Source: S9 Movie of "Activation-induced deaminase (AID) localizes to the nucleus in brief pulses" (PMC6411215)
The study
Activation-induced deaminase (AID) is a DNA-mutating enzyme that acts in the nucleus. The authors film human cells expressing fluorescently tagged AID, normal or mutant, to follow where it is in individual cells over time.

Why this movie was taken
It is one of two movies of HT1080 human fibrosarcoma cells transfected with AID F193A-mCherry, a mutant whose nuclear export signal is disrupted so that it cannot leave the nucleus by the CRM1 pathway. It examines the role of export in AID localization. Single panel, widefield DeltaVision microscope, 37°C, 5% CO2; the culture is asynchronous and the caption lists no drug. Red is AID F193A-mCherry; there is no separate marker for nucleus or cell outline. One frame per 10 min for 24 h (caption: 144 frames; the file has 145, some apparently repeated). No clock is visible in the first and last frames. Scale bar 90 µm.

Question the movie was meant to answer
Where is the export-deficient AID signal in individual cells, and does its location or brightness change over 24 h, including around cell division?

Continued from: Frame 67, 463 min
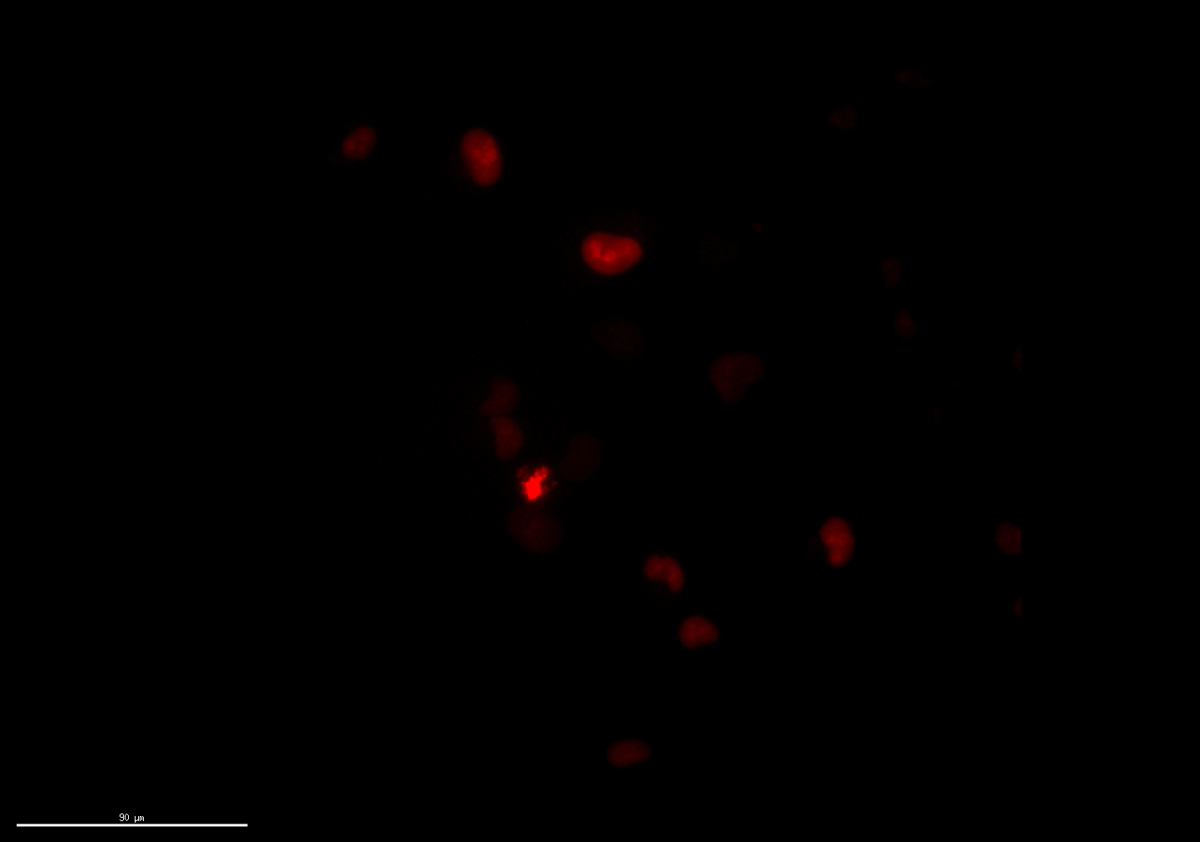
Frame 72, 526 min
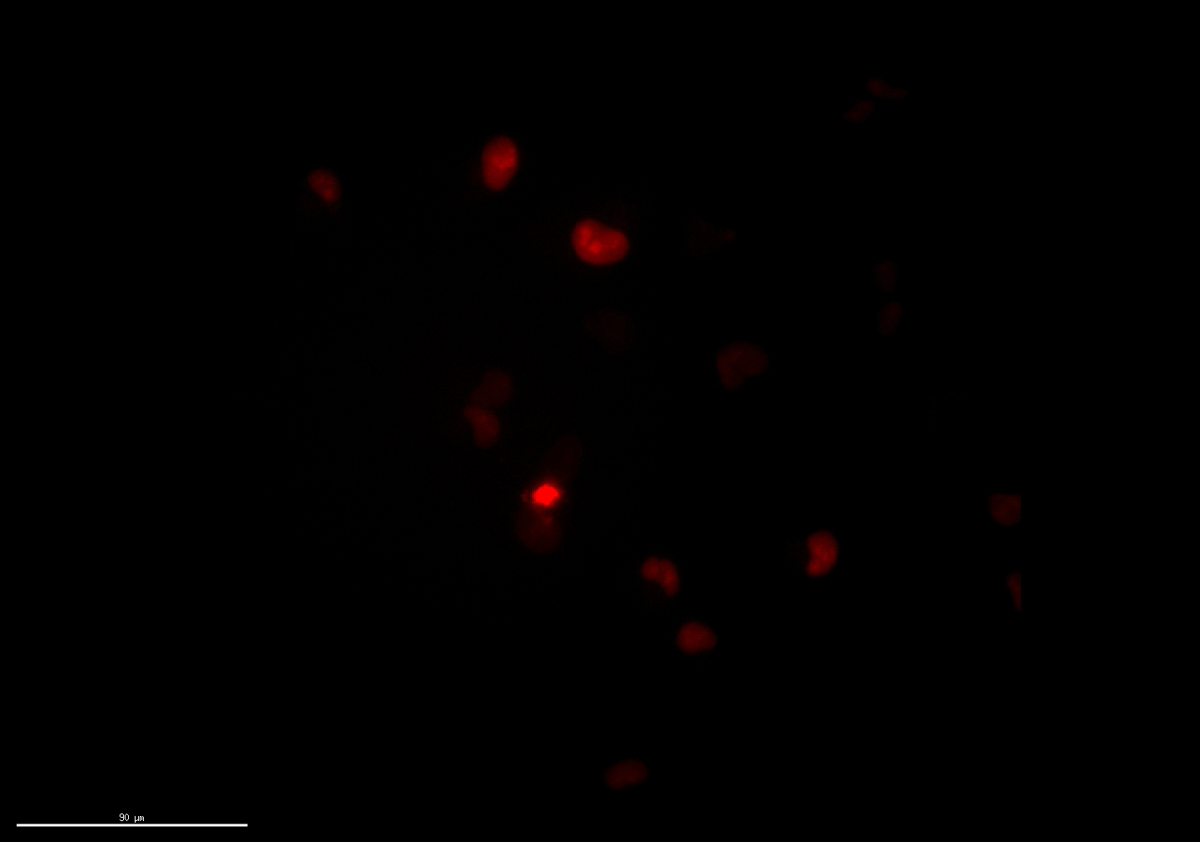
Both pairs of daughters from the two recent mitoses move closer together and keep AID F193A-mCherry in their nuclei. The upper nuclei go from about 31 to 12 µm apart, staying narrow, and the lower pair goes from about 21 to 16 µm. Cells re-spreading after mitosis could drift back together like this, but chance migration is also possible. Neither pair shows a rise in cytoplasmic signal.

The intense mass draws its lobes together into one compact body by about 501 min, with small fragments still at its edge. Progressive break-up of a dead cell is therefore less likely, and a protein aggregate being gathered, perhaps along microtubules, fits better. It now sits against the upper rim of the nucleus below it. From the other side, the upper daughter of the first pair stretches its dim nucleus toward the mass until their centres are about 17 µm apart. The crescent-shaped nucleus keeps its shape more than 30 µm away, so it is no longer a likely owner; the lower cell and the daughter remain candidates.

Interphase nuclei stay AID-positive as several indent and one migrates about 21 µm. No new division is evident.

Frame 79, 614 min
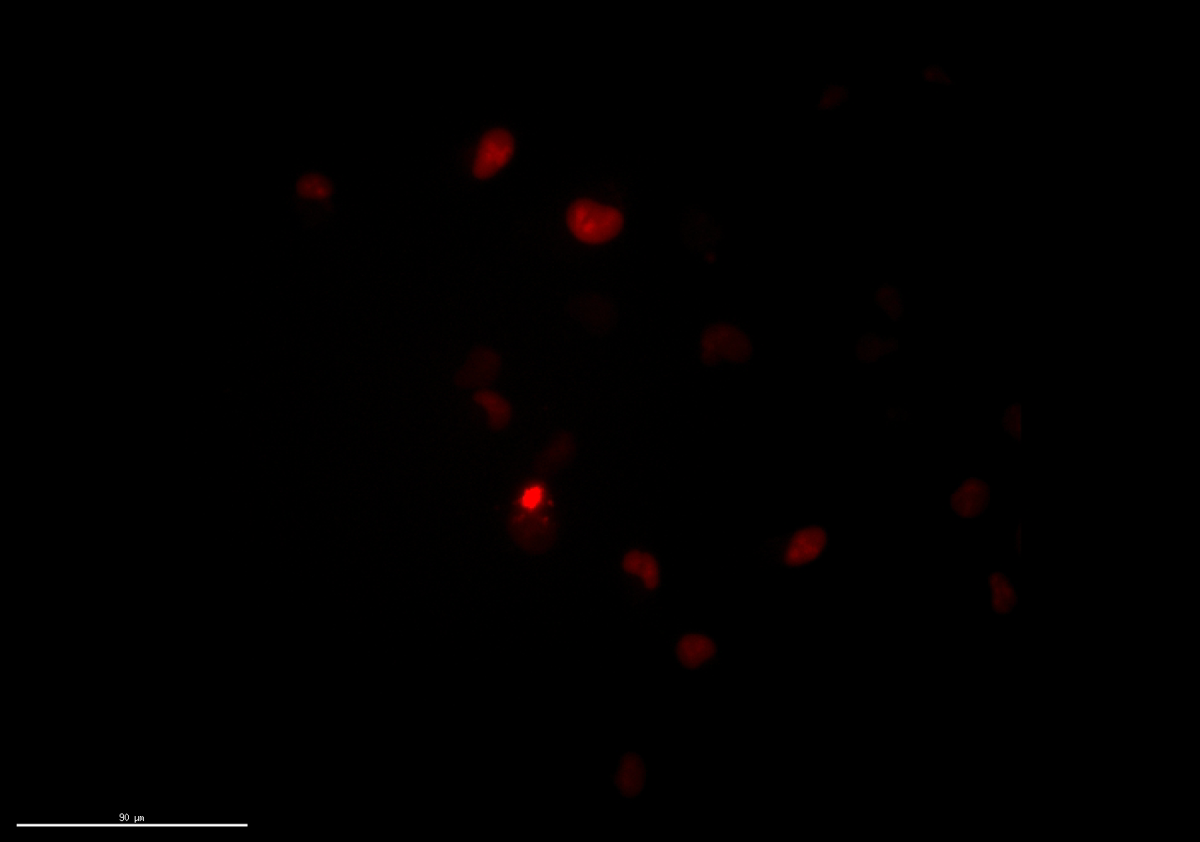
No cell divides in this interval, and export-deficient AID F193A-mCherry stays nuclear as cells reshape and move. The upper pair of daughters stays close until about 563 min, then separates from about 15 to 41 µm, which suggests interphase migration after mitosis is complete. The lower pair stays about 14-19 µm apart. Its lower nucleus widens and dims, with little change in its summed signal, so flattening probably dilutes its AID.

The intense mass shifts sideways around 551 min, then returns beside the larger nucleus below it, with several small bright bodies near that nucleus's upper rim. The first-pair daughter above it withdraws and ends about 20 µm away. I now favour the lower cell as the mass's owner, possibly collecting misfolded AID beside its nucleus as an aggresome, but without a cell outline this remains a guess. The daughter's nucleus fades at 551 min and recovers by 576 min, possibly another brief leak, though glare from the mass and defocus make it uncertain.

A notched interphase nucleus smooths into an oval, and the lowest nucleus of the field turns by nearly a right angle; neither leaks visible AID.

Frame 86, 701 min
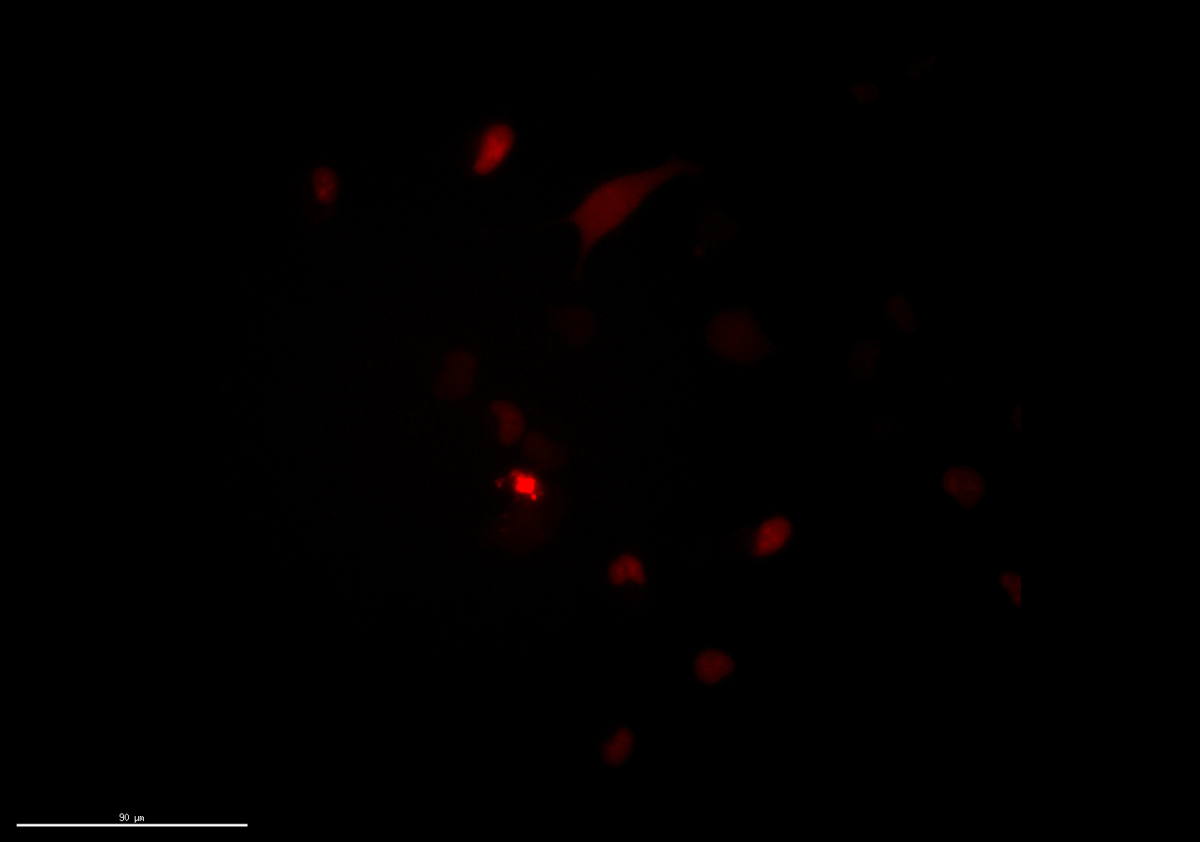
Two cells probably enter mitosis, and AID F193A-mCherry escapes the nucleus without needing CRM1. In the brightest notched cell, the nucleus rounds to about 17 µm by 676 min; by 689 min AID fills the whole cell, dimmer, with patches that fade by 701 min. To its lower right, a fainter cell releases AID between 664 and 676 min into an elongated body about 45 µm long, then contracts to about 25 µm. Envelope breakdown best explains spread within one frame interval, and shortening of the second cell fits mitotic rounding. The first is still spindle-shaped, with thin processes probably becoming retraction fibres. Interphase nuclear rupture is possible until daughters appear.

This supports the dilution I inferred for fainter divisions: dimming here accompanies redistribution, not necessarily destruction.

By 701 min the nuclear signal below the intense mass also becomes wider and fainter, possibly a third breakdown, though flattening or focus could do this. Other nuclei retain AID.

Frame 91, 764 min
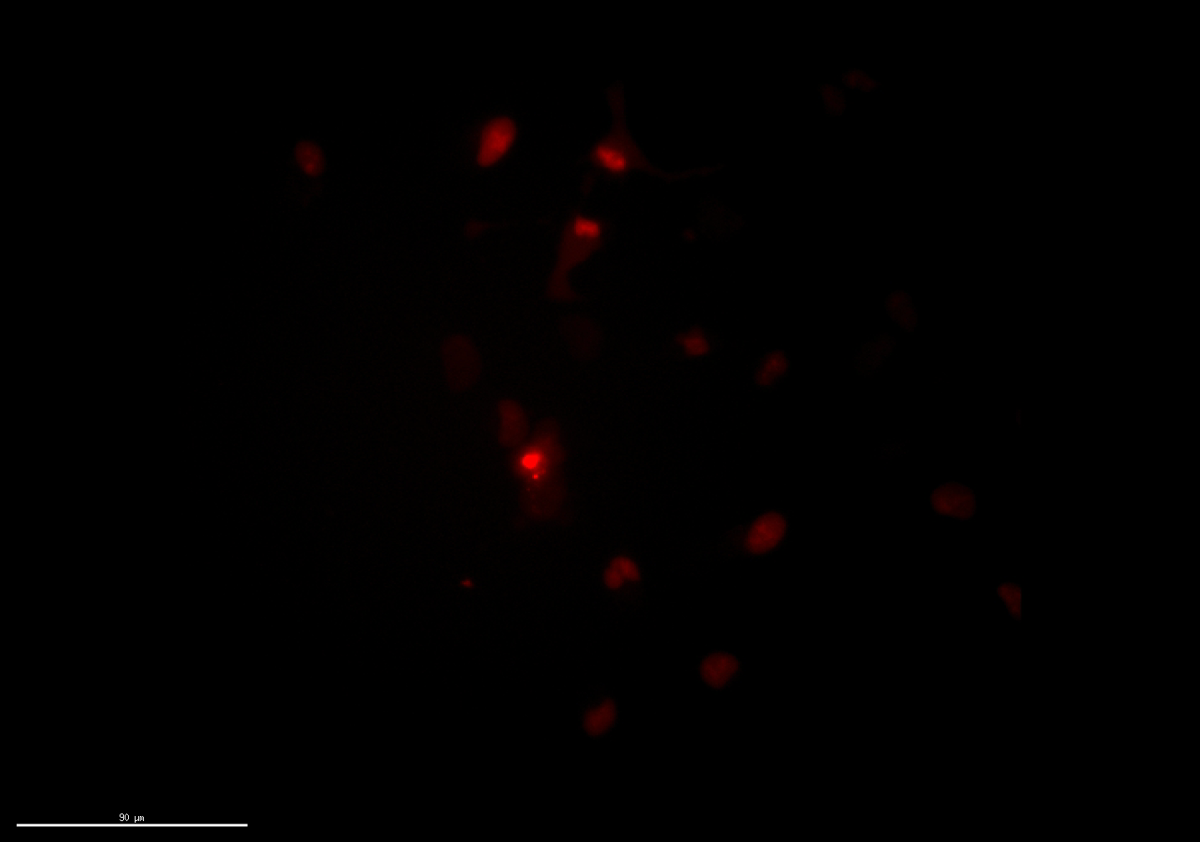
Both cells that released AID F193A-mCherry complete division, confirming envelope breakdown over interphase rupture. The bright cell draws in its long body and rounds by 726 min, then cleaves into two similarly bright halves by 739 min. AID remains almost cell-wide at 751 min as the daughters re-spread along thin processes. By 764 min it is concentrated in compact nuclei about 28-30 µm apart, above a dimmer cytoplasmic remainder. Import therefore becomes visible after cleavage, probably once envelopes and pores are rebuilt, and is still incomplete. Such rapid refilling fits recapture of existing AID better than new synthesis alone.

The fainter cell divides by 714 min, and its daughters progressively concentrate AID in compact nuclei, ending about 32 µm apart.

The cell below the intense mass is probably also in mitosis. Its broad, dim signal contracts by 726 min into a smooth, even body about 20 µm across with no visible nucleus, and stays so to 764 min, as a rounded cell without a nuclear envelope would. The mass sits at its upper edge with small satellites scattered in the body, so this cell probably owns it. The dim first-pair daughter above keeps its own nucleus and is not part of this event. A small fragment shed from the mass travels about 35 µm away, possibly carried by an unseen cell. The other interphase nuclei retain AID.

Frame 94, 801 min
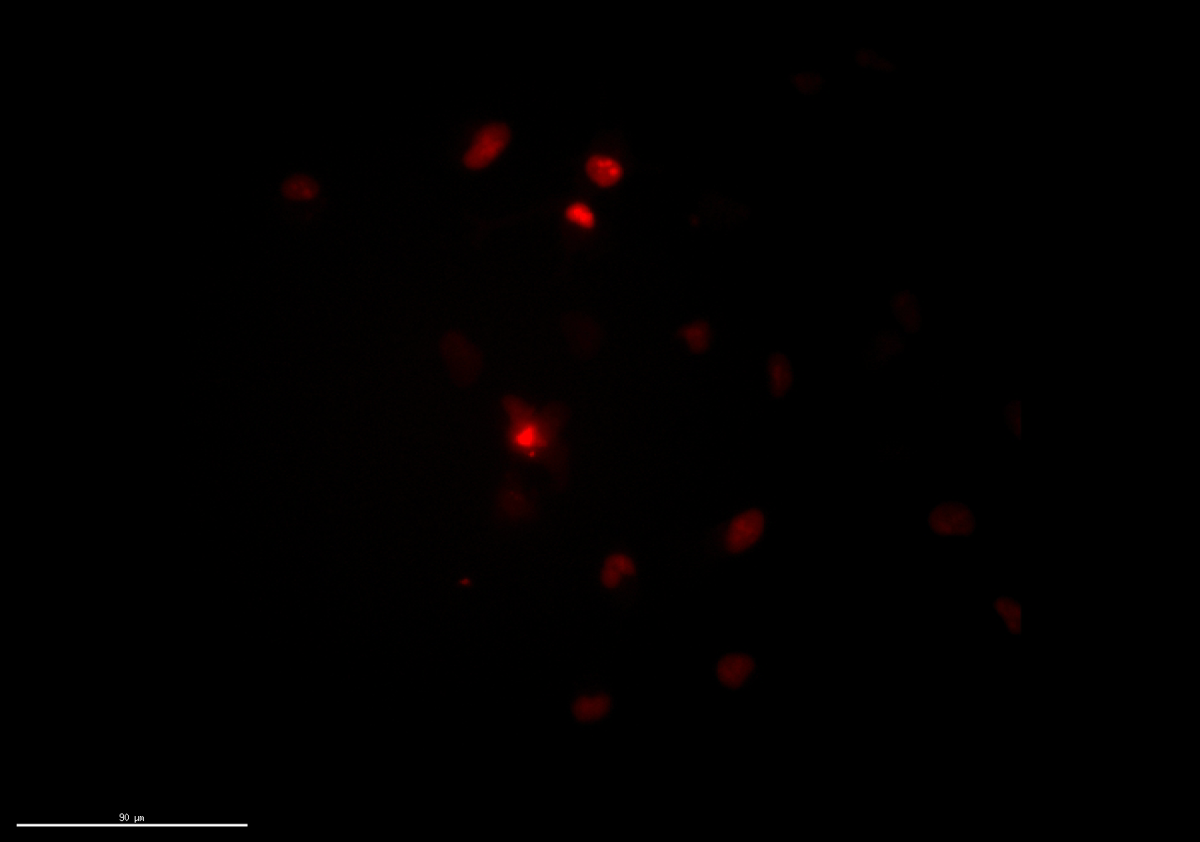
The two daughters of the bright cell finish refilling their nuclei with AID F193A-mCherry, and without CRM1 export the protein stays there. The cytoplasmic signal falls sharply by 776 min and is barely visible by 801 min, about an hour after cleavage, while both nuclei stay bright and swell. Import probably explains most of this clearance, although cytoplasmic flattening could add to it. The upper nucleus rounds to about 14 µm and regains bright internal patches, perhaps nucleoli re-forming; its sister stays more compact. They draw together from about 29 to 20 µm as their long processes fade or retract.

The fainter cell's daughters also keep AID nuclear, one lengthening to about 17 µm.

The cell carrying the intense mass probably cleaves. Its rounded, AID-filled body begins to spread at its lower edge at 789 min and by 801 min is in two parts: a dim, nucleus-free patch about 25 µm below the mass, and a dim lobe that stays beside it. The mass has gone to one daughter whole. This cell stayed dispersed for about 90 min, longer than the bright cell's 50 min, so its mitosis may have been delayed. Other interphase nuclei retain AID.

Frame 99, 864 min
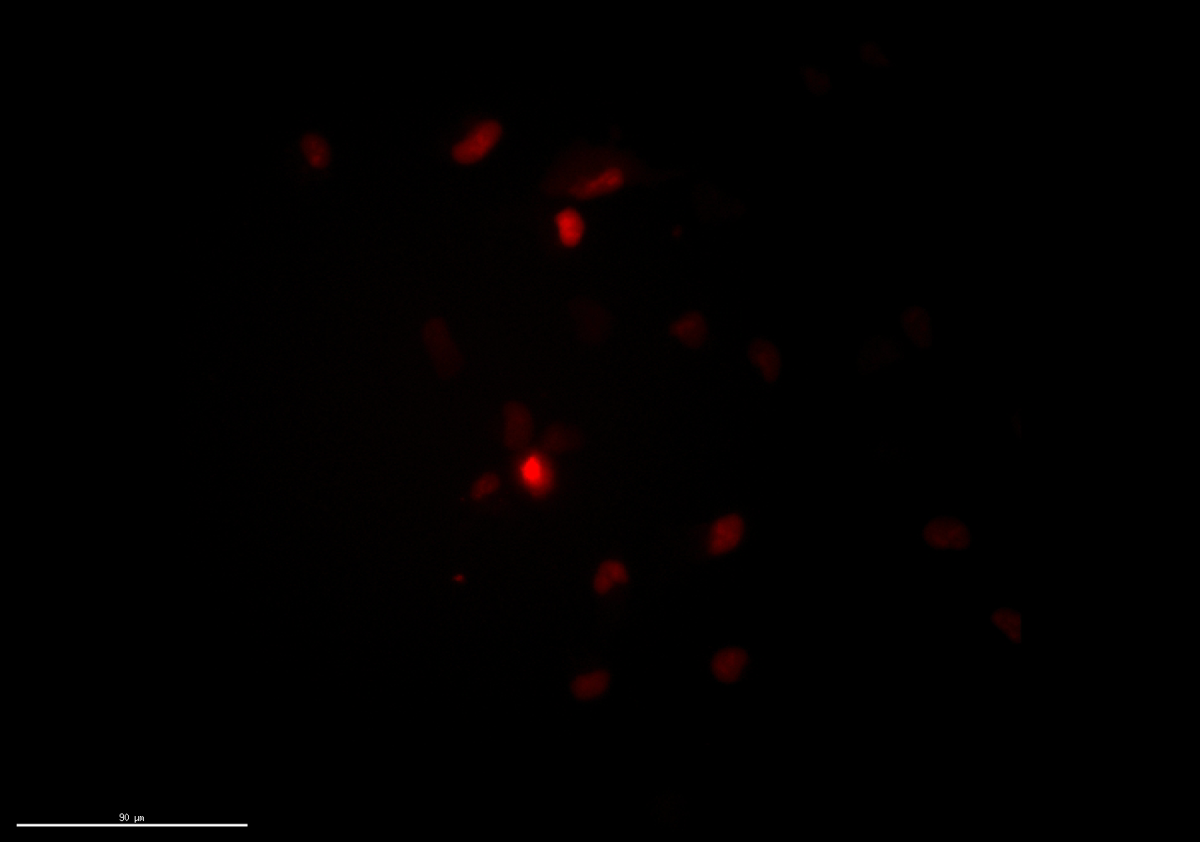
One newborn nucleus probably ruptures in interphase, spilling AID F193A-mCherry without CRM1 export or mitosis. The upper daughter of the bright cell lengthens its nucleus from about 14 to 20 µm by 851 min, keeping AID inside. By 864 min the nucleus is a thin, dimmer rod about 24 µm long that has lost about a third of its AID, and diffuse AID fills a spindle-shaped cytoplasm. Coming only about ten frames after cleavage, without rounding, this is unlikely to be another division. Squeezing or stretching could have torn the envelope, as suspected in the first pair; faulty envelope assembly or early cell death is possible. The sister keeps AID nuclear as its nucleus fills out.

The daughters of the mass-bearing cell follow the usual path. The detached patch condenses from 826 min into a compact nucleus about 13 µm long, as AID is re-imported after mitosis. The other daughter remains as a dim lobe under the lower right of the mass until 851 min, after which the mass covers it. The two ovals above the mass are older neighbours: the formerly crescent-shaped nucleus and the upper first-pair daughter, both visible throughout this division.

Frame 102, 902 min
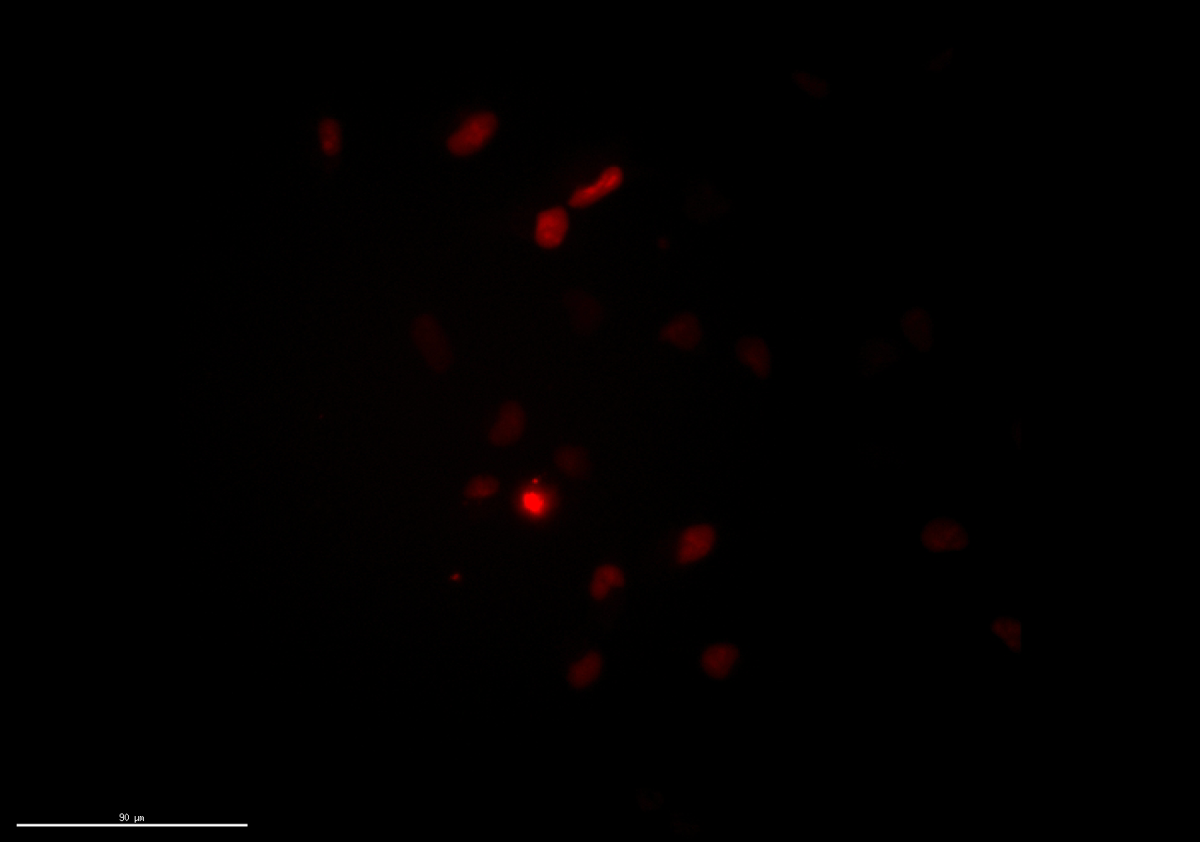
The daughter whose nucleus ruptured regains compartmentalisation, so the breach was transient. Its nuclear AID F193A-mCherry returns quickly, to most of the pre-rupture level by 877 min and over 90% by 902 min. The cytoplasmic haze clears more gradually: roughly 40% is gone by 877 min and 70% by 902 min. The nucleus is again a bright, sharply bounded rod about 25 µm long. The envelope probably resealed, allowing importins to recapture spilled AID while blocked CRM1 export kept it inside. In other cells, ruptures form at weak spots in the lamina and are sealed by ESCRT machinery (PMC8657813), but no repair marker is present here. Recovery weakens the early cell-death reading. The sister nucleus broadens to about 16 × 13 µm while staying AID-positive.

The intense mass moves away from the two neighbouring nuclei above it, by about 8-13 µm, and a small bright body separates at its upper edge. The compact nucleus to its left is one daughter of the mass-bearing cell; the other is still hidden by the mass. Other interphase nuclei retain AID, one while migrating about 13 µm.

